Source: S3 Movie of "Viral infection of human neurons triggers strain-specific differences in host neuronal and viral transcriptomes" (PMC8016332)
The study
The authors infect human SH-SY5Y neuroblastoma cells, terminally differentiated into neurons over 18 days, with one of three HSV-1 strains (F, KOS or McKrae). They sequence host and viral RNA together, and also examine viral proteins and cell morphology.

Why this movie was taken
It is one of a set of four time-lapse movies (mock, F, KOS, McKrae) used to look at neuronal morphology during infection. This one shows neurons infected with strain KOS, which carries a known point mutation in the viral gene US9. Virus was applied for 1 hour (the methods imply an MOI of 10), then replaced with fresh medium. Single panel, label-free transmitted light (the paper says brightfield), 20X, greyscale, no fluorescent marker. The cultures contain neuronal cell bodies and the neurites projecting from them. One image was taken every hour for 24 hours (24 frames). No clock or scale bar is visible in the first and last frames, and the exact time of the first image after infection is not stated.

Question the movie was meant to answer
Does the morphology of the neuronal culture (cell bodies, neurites and their contacts) change over a day of infection with this strain, and if so how and when?

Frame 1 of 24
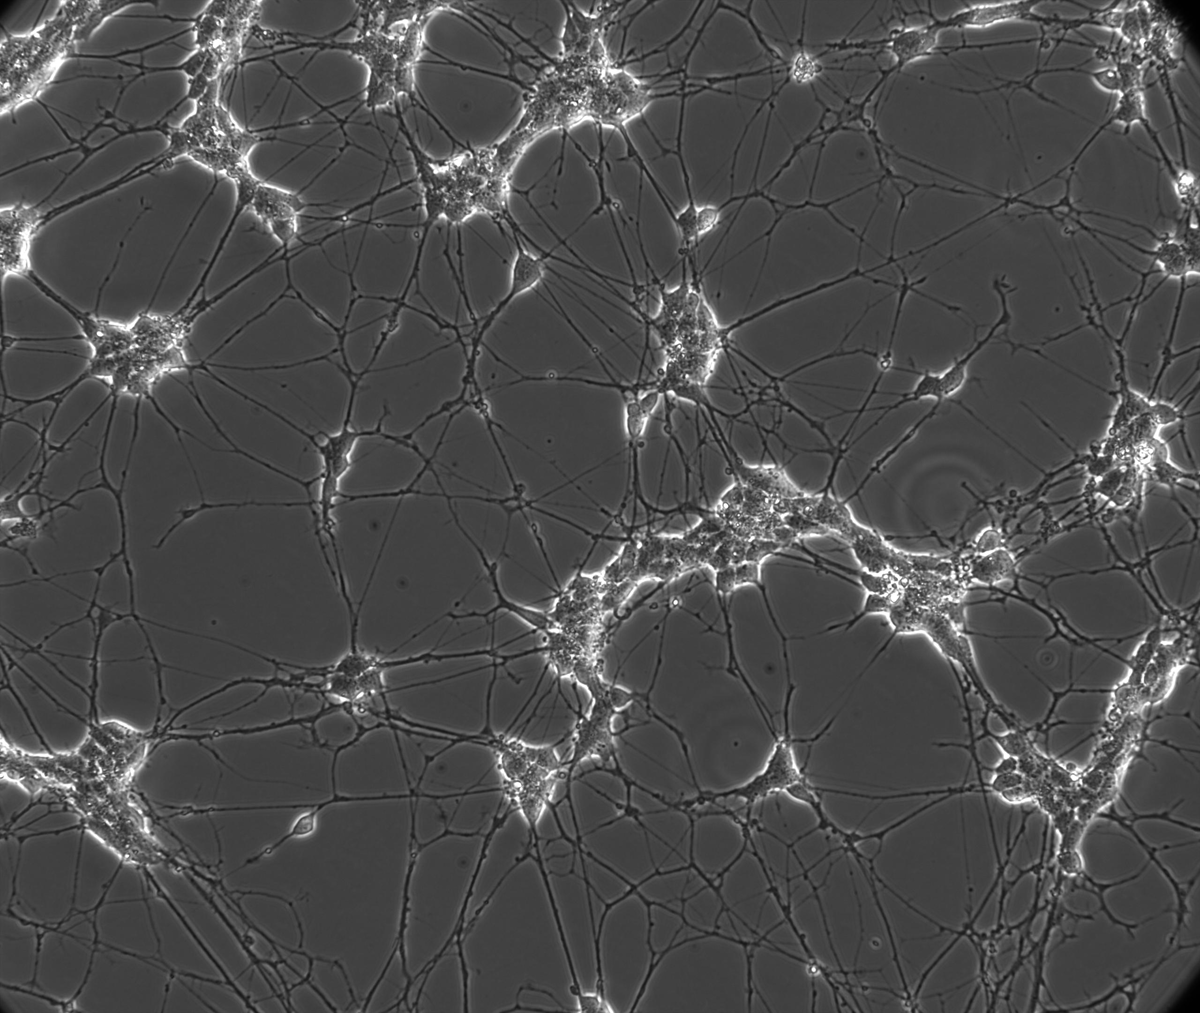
These SH-SY5Y neurons have left the cell cycle and wired themselves into a network: cell bodies adhere in ganglion-like clumps and cords, while neurites bundle into cables that bridge them. Microtubules and neurofilaments stiffen each neurite and carry motor-driven cargo, actin and adhesions hold its branches to the substrate, and tension pulls the bridges straight. HSV-1 exploits this layout. From other work, its capsids enter by membrane fusion, ride dynein to the nucleus, replicate there and shut down host protein synthesis, and progeny leave along axons on kinesins, a step US9 assists. KOS carries a US9 mutation, so its outward axonal transport may be altered, though at an MOI near 10 most cells were probably infected directly. The experiment asks whether and when the infected cells lose their architecture.

At this point the network looks intact. Flattened somata are packed against one another, isolated neurons keep tapered, spindle or triangular bodies, and long, taut, branching neurites connect nearly every clump. A few rounded, refractile bodies sit on the clumps, and some neurites near the right-hand clusters are beaded, probably reflecting background death and wear in an old culture. Without a viral marker, early infection is invisible here, so intact shape does not mean uninfected.

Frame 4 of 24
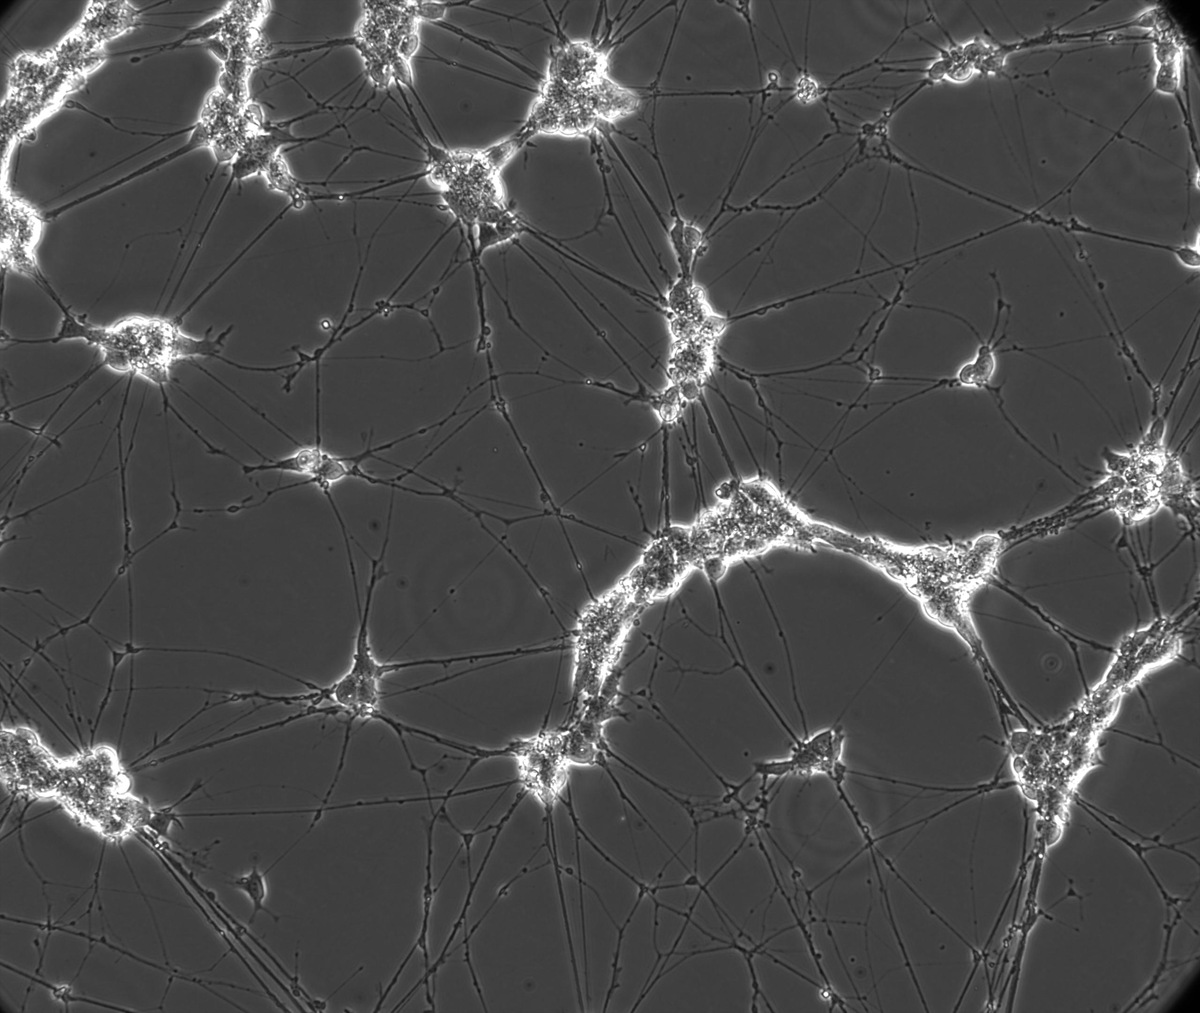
The network is contracting: neurons are losing their grip on the substrate while keeping hold of each other. The change is slight in the first hour, then clear over the next two, when about a third of the visible neurite length disappears. Clumps draw in and round up, and their brighter halos fit taller, less spread cells. The central cord narrows, smoothing its scalloped edge, and a soma below an upper clump is drawn up against it.

Actomyosin tension within somata and neurites, set against weakening focal adhesions, would explain this. Fine side branches disappear, surviving neurites run straighter, and the loose mesh between the cord and the right-hand cluster gathers into one cable. An isolated neuron nearby goes from spindle-shaped to rounded, losing its thick process toward the cord. A small isolated group between the left clump and the cord rounds by the second hour, yet by the third it lengthens and sends out a tapered process, so rounding can reverse.

From other work, HSV-1-infected cells round up, and the viral pUL7-pUL51 complex helps hold their focal adhesions together (PMC5215335). This is probably early cytopathic effect rather than lysis. Inoculation or medium stress is a weaker explanation, because mock neurons filmed the same way lose only about a seventh of their neurite length over these hours and stay spread.

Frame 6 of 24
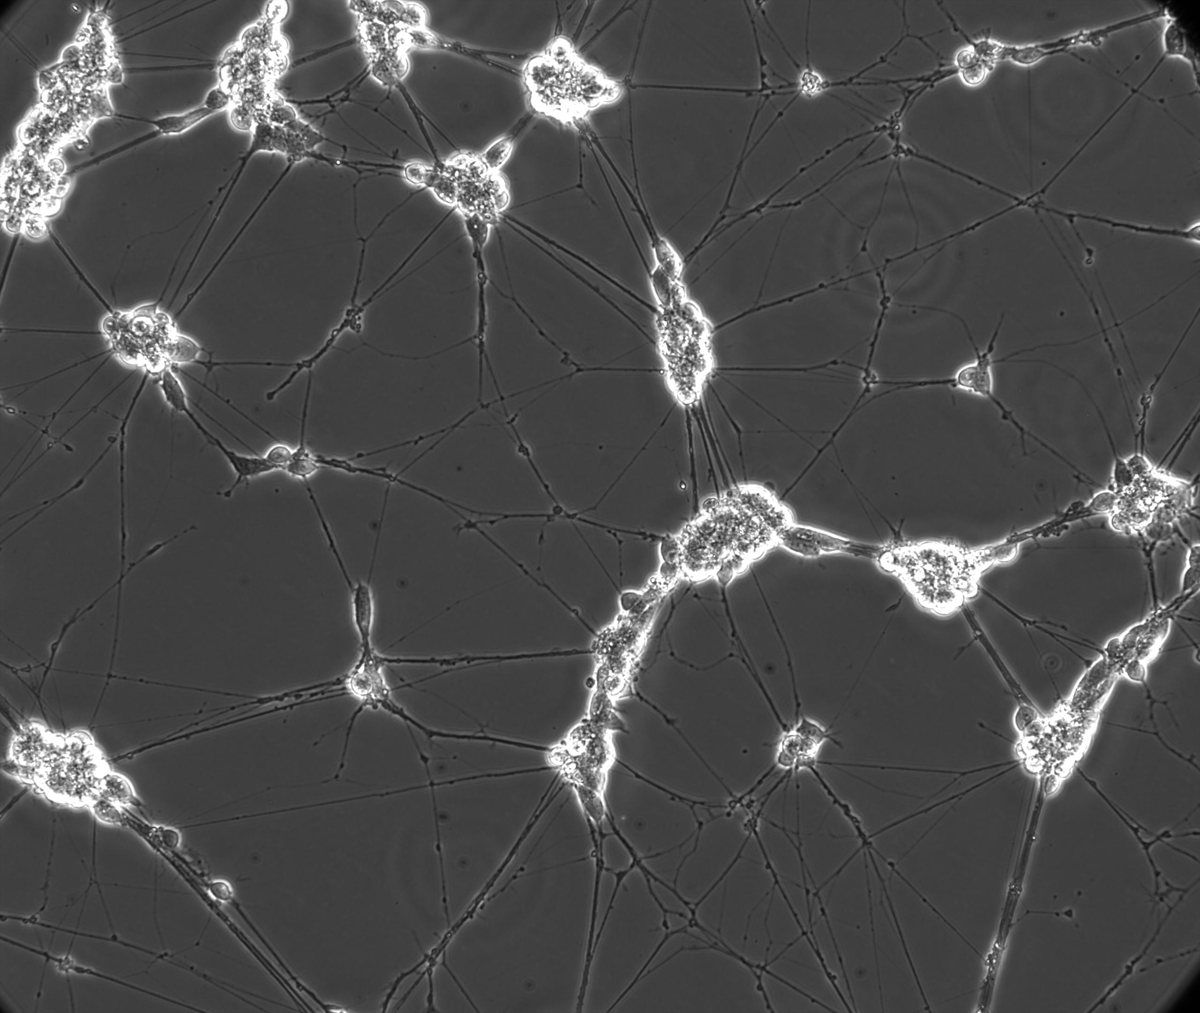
The neurons keep contracting, and the cords are now breaking up into compact knots of somata joined by taut neurite cables. The triangular clump beside the central arch thins its links in the first hour and rounds up in the second, while the arch narrows to a slim bridge on one side and a beaded string of cells on the other. Cohesion and cortical tension now seem to exceed substrate adhesion, so cells gather into balls.

Some somata instead line up along the cables. A lone neuron below the lower-left clump moves onto the nearby bundle and rounds, and spindle-shaped somata now stand clear of several clumps. They could be dragged by tension or actively sliding along neurites. At clump edges, cells bulge as separate rounded bodies, so cell-cell contact is probably loosening too.

Thin branches continue to disappear, but the main cables persist, which argues against wholesale axon degeneration. Viral actin and adhesion remodelling remains the likely, unproven cause.

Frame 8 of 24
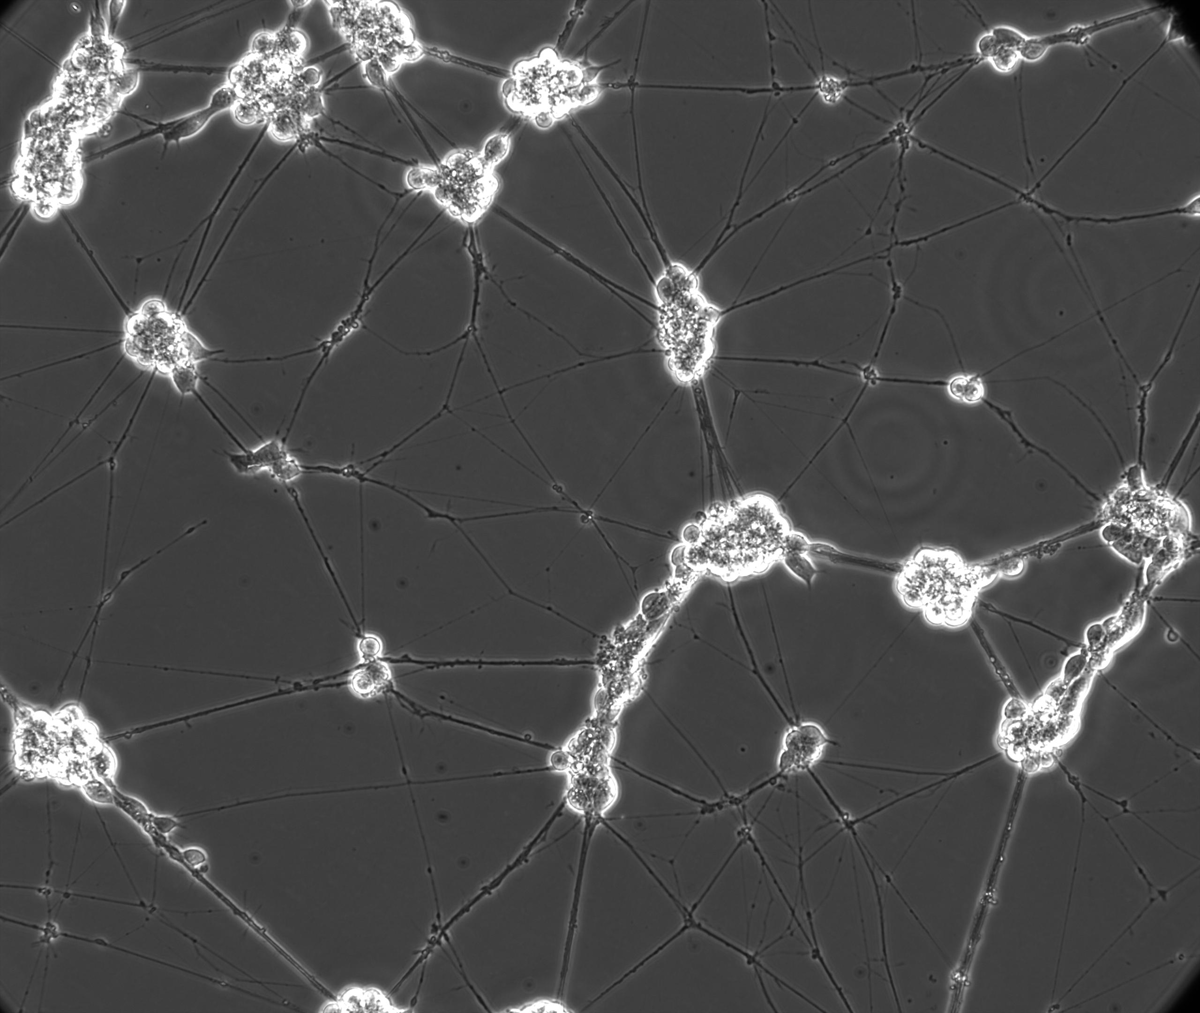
The neurons are now rounding up one by one, even inside clumps that still hold together. The triangular clump between the central arch and the right-hand cluster starts to bulge in the first hour and is mulberry-like by the second, each outer soma a separate bright dome. Rising cortical actomyosin tension with partly weakened junctions would give this outline, supporting the earlier suspicion of loosening contacts.

Some isolated neurons follow the same course: one above the right-hand cluster withdraws its branched process and rounds within the first hour, and a spindle-shaped soma shortens against its partner into a rounded pair. Flattened cells beside an upper clump are drawn in later, while the small group between the left clump and the cord keeps a spread, tapered soma. The response is therefore asynchronous, perhaps reflecting differences in infection stage or adhesion.

Parallel neurites below the central clump zip together and the lower mesh simplifies. Clumps enter at the lower edge, probably hauled along cables that still transmit tension. The somata are changing shape before the main neurites fail.

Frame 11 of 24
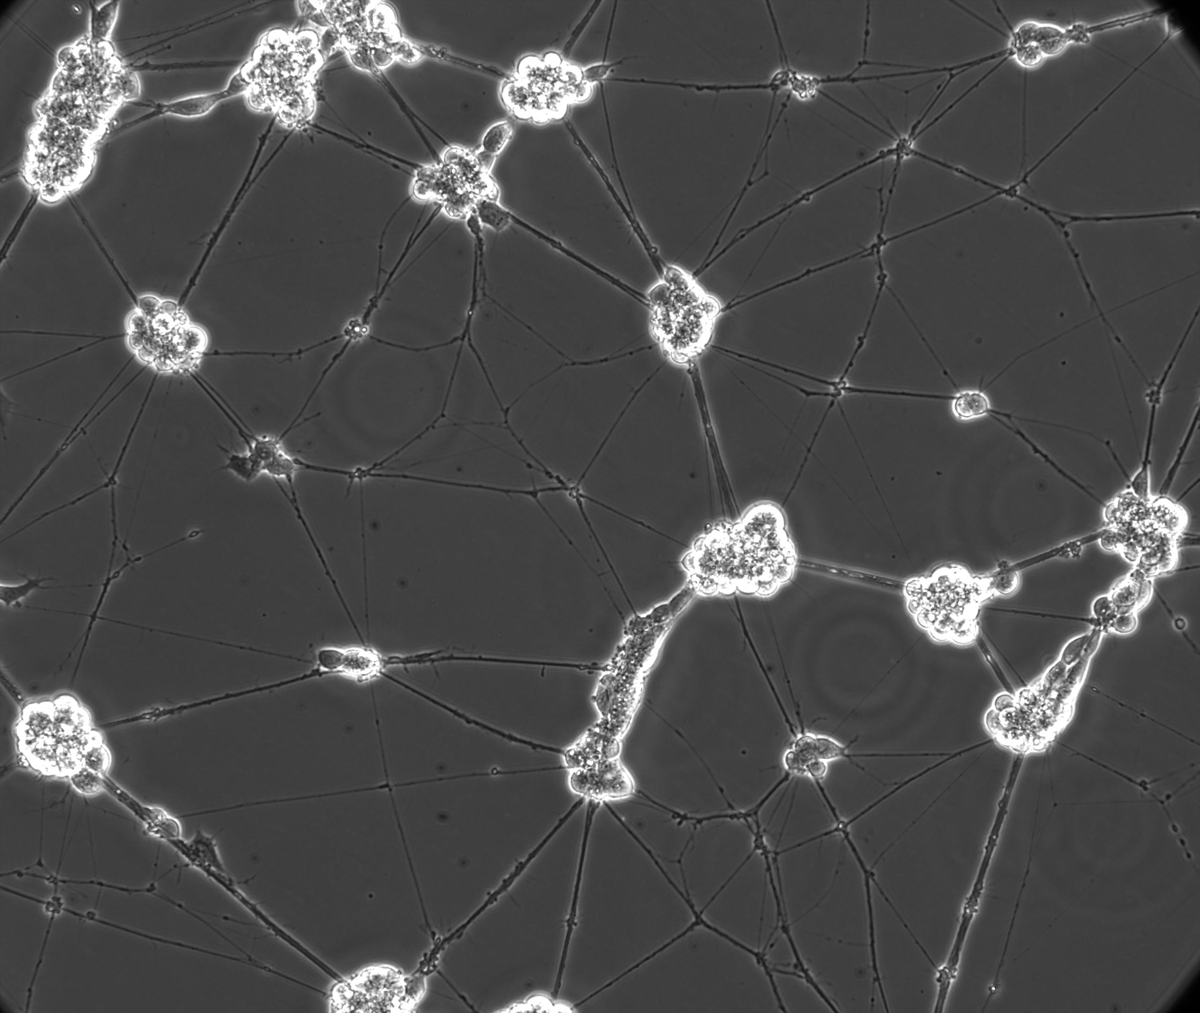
The neurons are still consolidating into tight balls, but rounding again proves partly reversible. The isolated rounded pair between the lower-left clump and the central arch stays compact for two hours, then lengthens along its cable. The small group of somata below the central clump extends a tapered process toward a neighbouring neurite from the first hour. On the lower-left bundle, a soma that had rounded flattens within the first hour and stays spread. These cells therefore still have working cytoskeletons and some adhesion.

Elsewhere contraction wins. A tapered soma beside the central clump is pulled in by the second hour, leaving a bare neurite bridge, and outer cells bulge more distinctly. The cord below the right-hand cluster draws apart into a beaded upper group and a lower clump. Parallel neurites leaving the upper-left clumps zip into fewer bundles, as adhesion between shafts and shared tension would favour.

The major cables still hold without obvious widespread lysis. Infection probably biases the balance of tension and adhesion. Ordinary aggregation is less likely, since mock neurons at the same stage keep flattened clumps and a full neurite mesh.

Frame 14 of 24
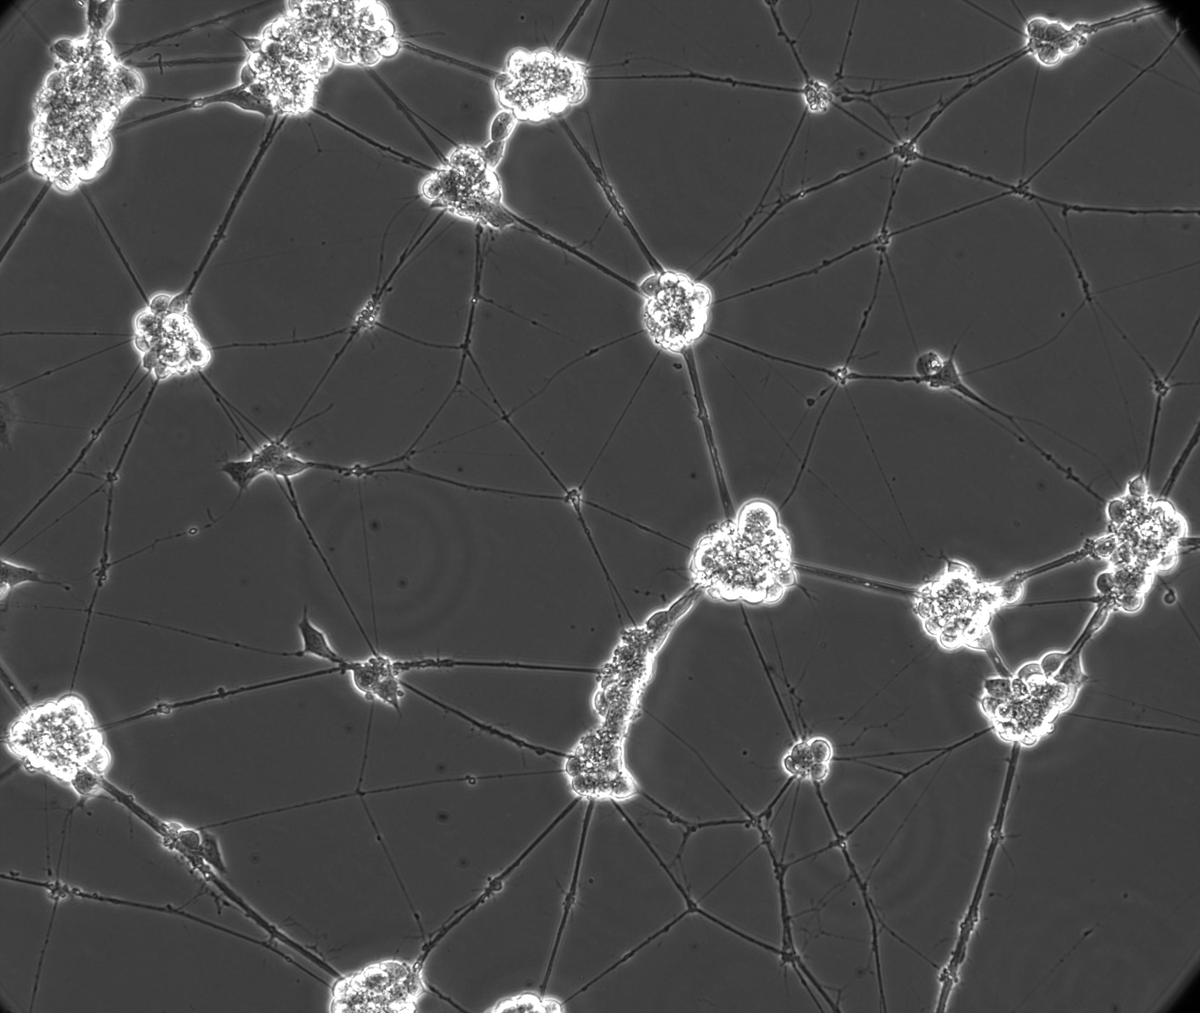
Single neurons are regaining their grip on the substrate while the clumps go on compacting, so two opposite shape changes now run side by side. The rounded pair above the right-hand cluster loosens in the first hour and separates in the second. One soma then flattens into a triangle with fine protrusions while its partner stays round, granular and marked by a refractile inclusion, perhaps an early sign of damage. The isolated pair left of the cord follows: one soma steps off the cable and spreads on its own process. By the third hour an edge cell of the clump below the right-hand cluster also opens into a pointed fan. Renewed actin-driven protrusion and adhesion would explain this, perhaps in less infected cells. Mock somata spread and migrate in the same hours, so this may be normal motility that survives infection, and it weakens the case for a purely progressive cytopathic effect.

Tension still dominates elsewhere. The clump below the right-hand cluster pulls in its broad tail by the second hour, leaving a thin link, and two upper-left clumps merge. The group below the central clump withdraws its recent process.

Near the re-spread pair, one of two parallel neurites breaks and its stub shrinks to a bulb, so some thin neurites fail as main cables persist.

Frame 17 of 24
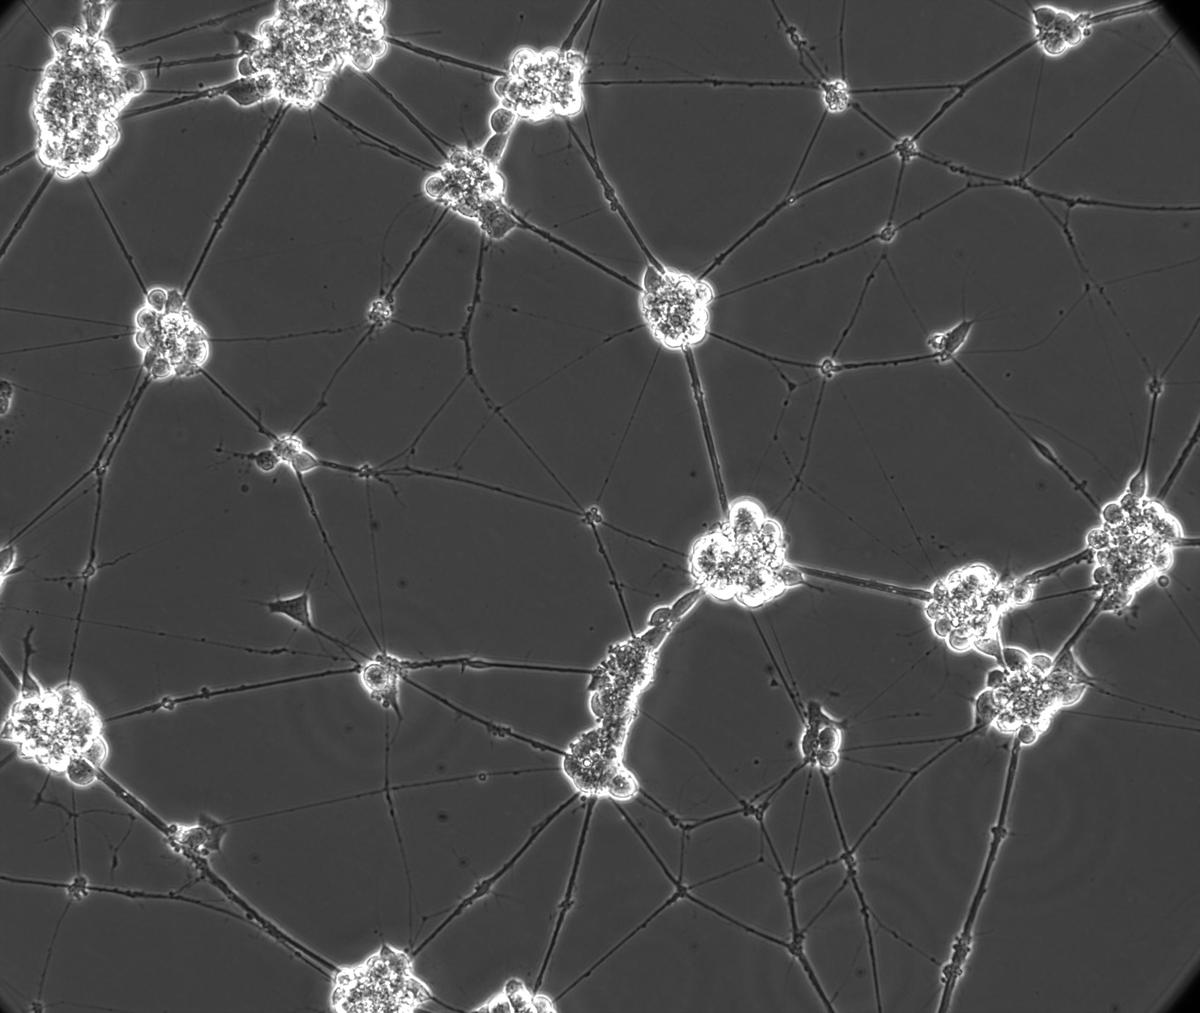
The neurons are still able to protrude, re-adhere and probably move along neurites, so their cytoskeletons and energy supply are not shut down, yet spreading remains temporary and cell-specific. In the re-spread pair, the flattened soma loses its triangular shape within an hour, and a long thickening forms on the cable just beyond it. By the second hour this is a separate spindle-shaped swelling, and by the third it has travelled more than halfway to the right-hand cluster, while two bodies remain at the node. It is clearly narrower than a rounded soma, so it could be a small soma stretched along the neurites or a bolus of cytoplasm.

The small rounded group below the central clump puts out a broad, ruffled protrusion in the first hour, and fans at the edge of the clump below the right-hand cluster grow larger and more pointed. Meanwhile, a flattened soma below the left clump rounds up by the second hour and by the third is a small, dark, vacuolated body trailing fragments of its processes, so it may be damaged.

Clumps become more lobed, consistent with further loosening of contacts. Parallel neurites zip together and some fine ones bead, while the main cables persist.

